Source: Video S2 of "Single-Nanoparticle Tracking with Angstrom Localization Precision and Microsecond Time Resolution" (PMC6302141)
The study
The authors build a dark-field microscope with ring-shaped (axicon) total internal reflection laser illumination, measure how precisely single gold nanoparticles can be located, and try it on a motor protein in vitro.

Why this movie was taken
It tests a smaller probe on a moving motor. One head of a human kinesin-1 heterodimer (cysteine-light, S55C) is biotinylated and bound to a streptavidin-coated 30 nm gold particle. Pig brain microtubules are fixed on glass; ATP is 10 µM, at about 25 °C. The grey spot is laser light scattered by the particle; the protein and microtubule are not labelled. Single panel, 0.81 × 0.95 µm (about 17 nm per video pixel); the microtubule plus end is towards the top. Recorded at 50 µs per frame, replayed at 100 frames per second. Many file frames are near-duplicates, so the exact real duration is unsure. No clock.

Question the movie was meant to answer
How does the position of the particle on the kinesin head change over time, along and across the microtubule axis?

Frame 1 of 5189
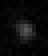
Kinesin-1 is a dimeric motor whose two heads, joined through flexible neck linkers to a shared coiled coil, alternately bind tubulin and hydrolyse ATP. Other work shows that the two heads take turns leading: the rear head detaches, passes its bound partner and rebinds ahead. Each head therefore advances about 16 nm per step while the molecule's centre moves 8 nm toward the plus end. Here a gold particle reports the position of one head only, along and across the microtubule. At 10 µM ATP, the motor should spend tens of milliseconds waiting for nucleotide, many exposures at 50 µs each, so brief unbound states may be resolved. A 30 nm particle loads the head with less drag than a 40 nm one, but scatters roughly five- to sixfold less light.

The single compact scattering spot is consistent with one gold particle carried by a kinesin head, probably engaged with the unseen microtubule. Its roughly 300 nm breadth is set by diffraction, and each camera pixel spans about 67 nm, so a 16 nm head step would shift it by only a quarter of a pixel. One frame cannot tell whether the head is bound, or tethered and diffusing; that needs its position and fluctuations over time.

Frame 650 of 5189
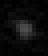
The kinesin first holds its labelled head still, then appears to release it from tubulin. For about 24 ms the gold keeps its place within 4–5 nm along and across the microtubule, as expected for a head docked while the motor waits for ATP. It then jumps about 18 nm plus-endward and leans about 7 nm to one side for roughly 3 ms, returns near its start, and moves forward again to about 14 nm by the end. Its sideways scatter doubles to about 9 nm over the same period.

A rear head that has let go and swings on its neck linker beside the bound partner would wander in this way; in other work, larger fluctuation of a gold-labelled head marks its detachment (PMC12005725). The return could be a failed step or only part of the tethered motion. A free 30 nm particle would have diffused hundreds of nanometres in this time, so something holds the gold.

At 50 µs per file frame the interval lasts about 32 ms, or less if duplicates were added. With an ATP on-rate near 5 per µM per second (PMC12005725), each wait at 10 µM should average about 20 ms, so one release in this time is expected.

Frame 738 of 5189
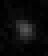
The labelled head completes its first forward step and docks. For the first 2–3 ms the gold still scatters widely, along the microtubule and across it, as the tethered head searches. It then settles about 15 nm plus-endward of its starting place, where its spread falls back to about 4 nm in both directions, and it stays there to the end of the interval.

An advance close to 16 nm that ends in a quiet dwell is what hand-over-hand walking predicts for one labelled head: the partner binds ATP, docks its neck linker, and the tethered head lands on the next site beyond it. This argues for a working motor rather than gold stuck to the glass. The lean seen during the wandering is also gone, so it belonged to the mobile state rather than to a fixed rocking of the particle. The interval adds at most 4.4 ms, for about 37 ms in all.

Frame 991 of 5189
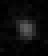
The labelled head stays docked on its new site for most of this interval, then probably lets go again. The gold keeps its place about 15 nm ahead of the start within about 4 nm until roughly 46 ms. In the last few milliseconds it moves about 8 nm further plus-endward and leans about 14 nm to one side, while its sideways scatter doubles.

The order fits the low-ATP cycle. While the labelled head is docked and empty, it is the one waiting for ATP and its partner hangs free. Once ATP binds and the partner lands ahead, the labelled head becomes the rear head, hydrolyses its ATP and detaches. The partner's own move would not carry the gold 16 nm, so it passes unseen here. A half-step forward with a sideways lean is where a tethered head should sit beside its bound partner; other work finds about 8 nm substeps to this one-head-bound state (PMC11136979). The interval adds at most about 13 ms, for roughly 50 ms in all.

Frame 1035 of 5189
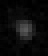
The labelled head appears to remain detached and tethered beside its partner. The gold stays on average about 7–8 nm ahead of its last docked place, half of a full head step. Across the microtubule it swings by 20–30 nm between successive samples, far more than the 4 nm scatter of the docked head.

Drag on a 30 nm particle is low enough that the tethered head should probably relax within microseconds to a few tens of microseconds, so each 50 µs exposure averages much of its motion. A displaced mean with extra scatter left over is the expected sign of detachment, and both are present. Photon noise is a poor explanation, because the gold is as bright as it was when quiet. Six or so samples are still few, and the interval adds at most 2.2 ms. At 10 µM ATP the bound partner could wait much longer for the nucleotide that would throw the labelled head forward.

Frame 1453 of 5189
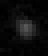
The labelled head goes on wandering, so the motor is probably waiting with one head bound until ATP reaches the partner. The gold averages about 10 nm ahead of its last docked place and scatters by about 8 nm along the microtubule and 9 nm across it, roughly twice the docked spread. It leans to one side in many samples and recentres in others without finding a quiet position.

In other work, ATP binds while only one head is attached (PMC11136979). Binding docks that head's neck linker and biases its tethered partner toward the next plus-end site; until then the detached head has little forward bias, which fits this search without progress. Near the end the gold lies more steadily at about 31 nm from the start for 3–4 ms, close to the next site, but its sideways scatter stays broad, so a landing is not established. The interval adds at most 21 ms, for about 73 ms in all; the wait of some 27 ms since release is ordinary at 10 µM ATP.

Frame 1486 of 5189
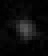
The labelled head is probably still tethered rather than docked. In this short interval the gold ranges over about 20 nm along the microtubule, between roughly 20 and 39 nm from its start, and leans to the same side as before in most samples. The steadier stretch near 31 nm has therefore ended, which weakens it as a lasting landing on the next site.

The spot also changes in brightness. Evanescent light weakens with height above the glass, so a head lifting away could dim its gold, but a few nanometres of lift should cost only several percent, probably less than this flicker. The position of the gold, not its brightness, is what points to a mobile head. The interval adds at most 1.7 ms, for about 74 ms in all, so the partner's continued wait for ATP is expected.

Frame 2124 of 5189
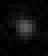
The labelled head finally ends its long search and advances. Until about 100 ms the gold still scatters by about 8 nm along the axis and 9 nm across it, centred some 8 nm ahead of its last docked place and leaning to one side. Then the lean disappears, both spreads fall below 5 nm, and the gold rests for about 4 ms near 30 nm from its start, one head step beyond the previous dock. At about 104 ms it jumps forward by roughly another 15 nm within one sample gap, at most 0.45 ms.

The sequence of release, sideways wandering and quiet landing ahead fits ATP binding to the partner, whose neck linker then carries the gold-bearing head past it. The tethered phase lasted up to 53 ms, longer than the 20 ms average wait but not exceptional. The 4 ms rest is short for two further cycles at 10 µM ATP, so it may be a brief dock or only a quiet pause during the move. The second advance has been followed for only about 2 ms. The interval adds at most 32 ms, for about 106 ms in all.

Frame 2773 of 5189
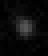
The labelled head keeps the ground it gained and creeps further, so the advance suspected in the last note was real. The gold stays near 40–43 nm from the start for about 14 ms. From about 120 ms its sideways scatter doubles to about 9–10 nm and its mean rises, and from about 127 ms it rests quietly at about 51 nm, with a spread of 4–5 nm both ways, until the end.

The last quiet place lies about 20 nm beyond the 30 nm rest, a little more than one 16 nm head step. The 8–10 nm gained within this interval is only half a step. One reading is that the head was not fully settled near 41 nm and landed on the 16 nm site only after the restless phase; another is that it stayed on one site while the particle turned on its biotin–streptavidin link. The movie does not decide between them. The interval adds at most 32 ms, for about 139 ms in all.

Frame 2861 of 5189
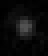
The labelled head probably lets go of tubulin again. Early in the interval the gold leaves its quiet place near 51 nm, moves about 8–10 nm plus-endward, and starts to scatter by about 7–9 nm both ways, twice its docked spread. Across the microtubule it swings out to one side by as much as 20 nm in several samples, and back between them.

These quick swings do not argue against detachment. A tethered head moves on its linker much faster than the samples are spaced, so it should appear as a broad, displaced cloud rather than a steady offset. The half-step forward and the lean to the same side repeat the first two mobile phases, which supports a common cause: a rear head held beside its bound, nucleotide-free partner. The interval adds at most 4.4 ms, for about 143 ms in all, and the partner's wait for ATP may continue.

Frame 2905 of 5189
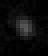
The labelled head remains mobile, so the motor is probably still waiting with one head bound. Along the microtubule the gold ranges between about 46 and 69 nm from its start, and across it from about 8 nm on one side of the axis to 18 nm on the other. Both ranges are too wide for the docked head, whose spread was about 4 nm.

Other work finds backward steps rare in unloaded kinesin, and a backward step followed by a forward one within about 2 ms would be very unlikely at 10 µM ATP. The back-and-forth is therefore better read as one tethered head exploring the space between its old site and the next than as stepping. The interval adds at most 2.2 ms, for about 145 ms in all. A landing would show as a sudden fall in scatter at a new position, which has not happened yet.

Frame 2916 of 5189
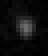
The labelled head swings sideways across the microtubule by about 17 nm between two samples at most half a millisecond apart, with little change along the axis, where it sits near 51 nm from the start. So fast a swing fits the tethered search of the last two notes: a head loose on its neck linker can cross this distance well within the gap between samples, and needs no ATP to do so.

Two samples alone could not establish this, but they continue a phase in which the gold has scattered twice as widely as when docked. The spot also brightens by about a quarter, which a sideways move alone would not cause; a change in the particle's height or orientation on its biotin–streptavidin link could contribute. The interval adds at most 0.55 ms, too short to expect the next ATP to arrive.

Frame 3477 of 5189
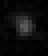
The labelled head lands on its next site and stays there. Within about 2 ms the gold stops swinging and settles about 66 nm from its start, roughly 16 nm beyond its previous quiet place. It keeps that position for the remaining 26 ms or so with a spread of only about 4 nm along and across the microtubule.

This completes the cycle whose release came about 8 ms before the landing: ATP binding to the partner probably docked its neck linker and carried the gold-bearing head past it. The new dwell is flat, without slow creep, so stage drift cannot account for the advance. While the labelled head is docked, the motor still has to bind ATP at this head, swing the unlabelled partner ahead and then release this head again; only the last of these would move the gold by much. A stay of this length is therefore ordinary at 10 µM ATP. The interval adds at most 28 ms, for about 174 ms in all.

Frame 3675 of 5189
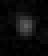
The labelled head stays docked for almost all of this interval. The gold keeps its place near 66 nm from the start with a spread of about 4 nm both ways, continuing the quiet dwell of the last note, which has now lasted about 35 ms. The motor is probably waiting for ATP on this head or for its partner to land ahead.

In the last millisecond the gold begins to edge plus-endward and leans to one side by about 10 nm in two of the last three samples. That resembles the start of the earlier mobile phases and could mean that this head has become the rear one and has just released. Three samples are too few to be sure. The earlier advances show that the gold is carried by a walking motor rather than stuck to the glass. The interval adds at most 9.9 ms, for about 184 ms in all.

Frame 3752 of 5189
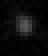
The labelled head moves forward again. Early in the interval the gold scatters more widely, leaning up to 15 nm to one side of its docked track, and its mean rises by about 10–15 nm; within 1–2 ms the lean has mostly gone and the gold reaches about 80 nm from its start.

This looks like a short tethered phase that ends in a forward landing. It began about 1 ms before this interval, so the whole excursion lasted only about 4 ms at most. Waits are random, so ATP binding to the partner soon after this head let go is not surprising. The gain is slightly less than a full 16 nm step, and the last samples have not been followed long enough to call the new position a dock. The interval adds at most 3.9 ms, for about 188 ms in all.

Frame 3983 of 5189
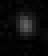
The labelled head has docked on a new site and rests there for about 10 ms. The gold keeps its place about 77–78 nm from the start with a spread of about 4 nm both ways, confirming the advance of the last note. The step is about 11 nm, shorter than 16 nm, perhaps because the particle sits differently on its link or because position errors of a few nanometres enter. The gold also rests about 4 nm further to the other side than before, which could reflect a tilted microtubule or a slightly different particle attachment.

In the last half millisecond or so the gold moves about 10 nm plus-endward and jumps about 20 nm sideways, the pattern that opened the earlier mobile phases. The head has probably just released tubulin again, though these are only a few samples. The interval adds at most 12 ms, for about 199 ms in all.

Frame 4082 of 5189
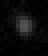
The labelled head makes its widest excursions so far, as expected of a head loose on its neck linker. Along the microtubule the gold swings between its last docked place, near 75 nm, and about 109 nm, some 30 nm ahead, within a few samples. Across it, the gold also swings by 20 nm or so. It then falls back to about 77–80 nm by the end of the interval.

The forward reach extends past the next site, expected near 93 nm, but the head does not stay there, so this is a search and not a step. The partner, still bound, probably lacks the ATP that would dock its neck linker and hold the forward position. Excursions this large exceed the 8 nm scatter of the earlier mobile phases; tilting of the particle on its link may add to the head's own motion. The interval adds at most 5 ms, for about 204 ms in all.

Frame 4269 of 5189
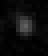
The labelled head stays mobile, so the motor is probably still waiting with only its partner bound. The gold averages about 87 nm from the start, roughly 10 nm ahead of its last docked place, and scatters by about 7 nm along the microtubule and 8–9 nm across it, twice the docked spread. Its swings along the axis are smaller than in the last interval and its mean creeps plus-endward, but it does not settle.

The lean reverses repeatedly, which is what a tethered head should do if it explores its surroundings faster than the samples are spaced. Its mean remains several nanometres to the same side of the docked track as in earlier mobile phases. The interval adds at most 9.4 ms, for about 213 ms in all; with some 15 ms since release, the wait for ATP is ordinary at 10 µM.

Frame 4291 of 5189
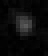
The labelled head makes one more large swing and may be landing. Within about half a millisecond the gold crosses about 30 nm from one side of the microtubule to the other, after lying about 24 nm further plus-endward than one sample before. It ends on its usual docked track, about 92–97 nm from the start and about 16 nm or slightly more beyond its last quiet place.

The swing itself fits the tethered search of the last two notes. A landing at this distance is where ATP binding to the partner would place the head, but only the last one or two samples lie there, and the head has passed through similar positions before without staying. The interval adds at most 1.1 ms, for about 215 ms in all.

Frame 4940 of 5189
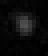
The labelled head has landed and stays docked throughout. The gold rests about 93 nm from its start, 16 nm beyond its previous quiet place, with a spread of 4–5 nm along and across the microtubule and no creep over about 32 ms. The sideways swings and the extra scatter of the last phase are gone. ATP binding to the partner has therefore probably completed another forward step of this head.

Now the cycle must pass through the docked half: this head empties and waits for ATP, its unlabelled partner is thrown ahead, and only then can this head release. None of that need move the gold by much. A 32 ms dwell is ordinary at 10 µM ATP and needs no stalled or stuck motor. The flat position also limits stage drift to a few nanometres over this time, far less than the roughly 93 nm gained since the start. The interval adds at most 32 ms, for about 247 ms in all.

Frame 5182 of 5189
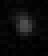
The labelled head stays docked, and no further release or step is visible as the record ends. The gold keeps its place about 92–93 nm from the start, with the same narrow spread of 4–5 nm along and across the microtubule. The dwell has now lasted about 45 ms, somewhat long but not unusual for a motor waiting on 10 µM ATP, since the docked phase also includes the partner's landing.

Over the record the head has covered close to six 16 nm steps, so the motor is working. The docked scatter is larger than the sub-nanometre precision other work reports for 30 nm gold fixed to glass (0.7 nm at 100 µs, PMC6978368); the coarse grey levels and compression of the file, together with rocking of the head or particle on its link, probably account for the difference. The interval adds at most 12 ms, for about 259 ms in all.

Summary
Kinesin-1 walks toward the microtubule plus end by alternating its two heads. ATP binding to the bound head docks its neck linker and biases its tethered partner forward, so the gold-bearing head should move 16 nm once every two ATP cycles.

The labelled head advances about 93 nm in at most 259 ms, close to six 16 nm steps. It alternates between quiet dwells, where the gold scatters by about 4 nm in both directions, and restless phases, where it scatters by about 7–9 nm or more. Quiet dwells lie near 0, 15, 51, 66, 77 and 93 nm; a brief rest near 30 nm and a less settled stretch near 41 nm fall between the second and third. In the clearest restless phases the gold sits 8–10 nm ahead of its last dock and about 5–9 nm to one side, as a detached head tethered beside its partner would. Each time it then settles further forward.

The average speed, at least about 0.36 µm/s, is near the limit set by an ATP on-rate of about 5 per µM per second (PMC12005725). The longest dwells are flat to within a few nanometres, so stage drift does not explain the advance.

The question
The movie answers it. Along the axis, the labelled head moves plus-endward in jumps separated by dwells: it docks near 15 nm by 35 ms, passes 30 nm at about 100 ms, jumps forward at 104 ms, and rests at 51 nm from 127 ms, 66 nm from 148 ms, 77 nm from about 187 ms and 93 nm from 214 ms. These times are upper limits if frames were duplicated. The moves to 15, 66 and 93 nm are close to 16 nm; the move to 77 nm is shorter, and the region between 30 and 51 nm is not cleanly resolved.

Across the axis, the gold stays on a narrow track while docked and swings by up to 20–30 nm in the restless phases, on average toward the same side. The main ones last from about 24 to 34 ms, 46 to 100 ms, 140 to 147 ms and 198 to 214 ms, with shorter ones near 120 and 183 ms. The gold is equally bright in both states, so photon noise does not explain the difference. That the restless state is detachment is an inference from its position, its scatter and its place before each forward landing.

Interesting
The restless state occupies roughly 40% of the record, and one lasts up to 53 ms. At low ATP, a motor that waits with one head bound should leave each head free for about half the time, so this fits ATP binding in the one-head-bound state, as other work reports (PMC11136979). Confidence is moderate, from one molecule. If right, these phases should shorten as ATP rises.

The tethered head leans, on average, to one side: to the right for a motor facing the plus end, if the image is not mirrored. A fixed sense would mean that heads pass each other asymmetrically. The label's place on the head could also create it. Confidence is low to moderate. Labelling other sites and averaging many steps would test it.

The docked track itself shifts about 10 nm to the opposite side over the 93 nm walk. A microtubule tilted by about 6° in the image would do this, as would a change of protofilament or a turn of the particle on its link. Confidence in any one cause is low. Tracking several motors along the same microtubule would separate them.

Near 200 ms the head reaches about 30 nm ahead of its dock and falls back without landing. This may show the free range of the tethered head before ATP holds it forward, or tilting of the gold on its link. Gold on a rigor-bound head would measure the tilting alone.

